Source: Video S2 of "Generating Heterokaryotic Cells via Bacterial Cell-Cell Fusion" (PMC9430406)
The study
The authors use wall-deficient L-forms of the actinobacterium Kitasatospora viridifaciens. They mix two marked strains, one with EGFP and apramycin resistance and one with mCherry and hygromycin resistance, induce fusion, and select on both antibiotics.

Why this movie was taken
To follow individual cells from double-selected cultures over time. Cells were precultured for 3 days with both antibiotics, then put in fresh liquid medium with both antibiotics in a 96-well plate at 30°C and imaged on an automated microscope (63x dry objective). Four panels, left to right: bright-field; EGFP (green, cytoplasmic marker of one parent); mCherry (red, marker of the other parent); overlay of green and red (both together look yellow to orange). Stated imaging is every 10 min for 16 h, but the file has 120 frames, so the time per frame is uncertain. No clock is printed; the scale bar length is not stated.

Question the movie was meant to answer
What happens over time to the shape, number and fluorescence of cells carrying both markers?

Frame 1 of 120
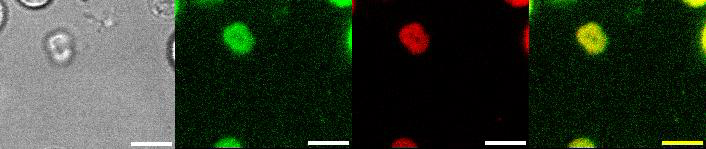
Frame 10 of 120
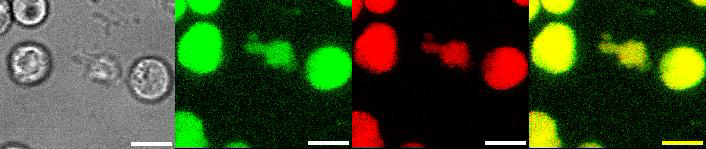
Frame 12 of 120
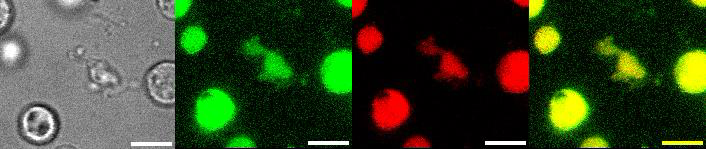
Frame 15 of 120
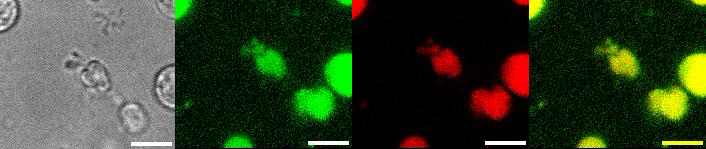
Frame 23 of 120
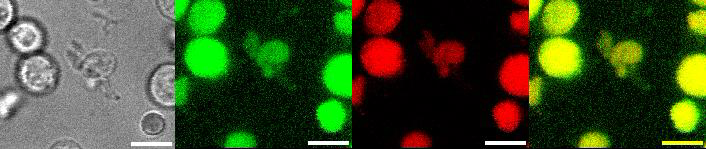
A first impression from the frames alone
Growth continues under double selection while the EGFP signal nearly disappears per area. Seen: the colony turns from balanced to mCherry-dominated in all compartments. From the notes' measurements, total mCherry rises severalfold while total EGFP levels off. Established: both antibiotics are stated to be present, so growth should require both resistance functions. Inference: simple loss of the EGFP/apramycin parental genome should eventually stop growth, yet the colony keeps expanding. This favours bleaching, reduced EGFP expression, or EGFP separated from the apramycin gene by recombination. Long-lived resistance enzyme or antibiotic decay could still mask genome loss.

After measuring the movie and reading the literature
Green fading probably comes from repeated imaging
Fused wall-less bacteria kept growing while their green signal faded and their red stayed, but nearly all cells that drifted into view late were still fully green, so repeated imaging light plus dilution by growth is a likelier cause than loss of one parent's genes.

The question was whether fused L-forms keep growing under two antibiotics while one parent's marker fades, and whether this argues for reduced expression or for EGFP separated from apramycin resistance.

The observation holds. In one colony, frames 36 to 116, area grew 4.7-fold, total mCherry 5.1-fold and total EGFP only 1.5-fold. The haze-free slope of green on red fell from 0.86 to 0.18. In the second growth movie 6 of 6 colony regions reached 0.19-0.25.

The decisive tests, an unexposed end-point field, varied light and genotyping of single spheres, cannot be run on these files. The cause is therefore inferred.

The movies do contain a partial control. Cells keep drifting in late. From frame 51, 82 of 86 newly appearing objects were greener, relative to red, than the colony in the same frame (36 of 40 unsaturated ones), although some are reappearances. One lumpy cluster arrived at frame 88 with ratio 1.04, the founder's starting value, against 0.39 in the colony at matched red, and fell to 0.68 in view. In s0004 the newcomer median stayed near 1 while the colony fell to about 0.26. This argues against a well-wide cause and for accumulated exposure, provided newcomers were unlit before, which was not tested. All 7 tracked round residents in s0004 also lost green relative to red.

Several measurements fit poorly. The ratio was flat for about 38 frames in both movies despite imaging. Residents lose green at 0.002-0.011 per frame, whereas the colony needs 0.03-0.04 if EGFP is made in proportion to mCherry. Dwell time did not correlate significantly with ratio. Newcomers drift down slightly, and 4 of 86 were no greener than the colony. In the lysis movie red fades faster. So growing, imaged cells may also make less EGFP.

Genome loss or recombination is unlikely: the shift goes the same way in every region counted and in non-growing residents, while without drugs the paper sees both red and green sectors. The first reader's list did include bleaching, and that part is supported.

Fig 3 shows this colony turning orange, but its legend says fluorescence was maintained; in the passages read, bleaching and ratio are not discussed. EGFP loss under imaging light is well known. The practical message is that colour ratio in these movies should not be read as parental genome ratio.

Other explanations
R1. Growing, imaged cells also make less EGFP (light stress, crowding). For: total EGFP nearly flat; a no-synthesis, no-bleaching model gives 0.23 of the starting ratio, close to 0.26-0.30; points (a) and (b). Against: newcomers stay near 1, so it must be local or light-dependent. Sole cause 0.15; contributor 0.35.
R2. Loss or dosage shift of the EGFP/apramycin chromosome. For: the paper proposes unequal ratios. Against: main colony and 6 of 6 s0004 regions move the same way to similar values; without drugs both red and green sectors form; growth continued with both drugs stated. 0.05.
R3. EGFP separated from apramycin resistance by recombination. Against: needs the same rare event in all regions and a shift in 7 of 7 round residents. 0.02.
R4. Medium or colony chemistry (acid, oxygen, antibiotic decay). Against well-wide forms: 82 of 86 newcomers greener in the same frame. A small well-wide drift is possible (point e), and acidity local to the colony is not excluded. 0.07.
R5. Focus, drift, display scaling. Against: level red in the same masks, steady background, good registration. 0.01.

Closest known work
Nearest: PMC9430406 (opened), same colony and shift visible in Fig 3, but unmeasured and described as maintained fluorescence. What is left as new is only the measurement and the newcomer control, which mostly point to an imaging effect.
PMC3528736 (opened, passages): EGFP bleaching in live HEK cells is accelerated by riboflavin in the medium (about 3.3-fold shorter half-time). Same: EGFP loss under light. Differs: mammalian cells, intense light.
PMC12002091 (opened, passages): bacterial time-lapse is limited by photostability; mCherry described as highly photostable. Differs: E. coli, engineered proteins, no fusants.
PMC7760116 (opened, passages): perspective on L-forms keeping several chromosomes; no such movie.
PMC9500057, PMC7188733, PMC7871415: search listing only, not opened.

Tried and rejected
First mask dropped parts of the bright early cell (f3-30); remeasured with another rule. Dwell time against ratio gave no significant correlation, partly because moving colony cells get falsely short dwell times; replaced by the newcomer count. Back-tracking of the s0004 cell at (186,105) was unstable. The right-hand resident in the main movie is too saturated for a rate. s0001 rejected as a matched bleaching control: settings unknown, red fades faster.

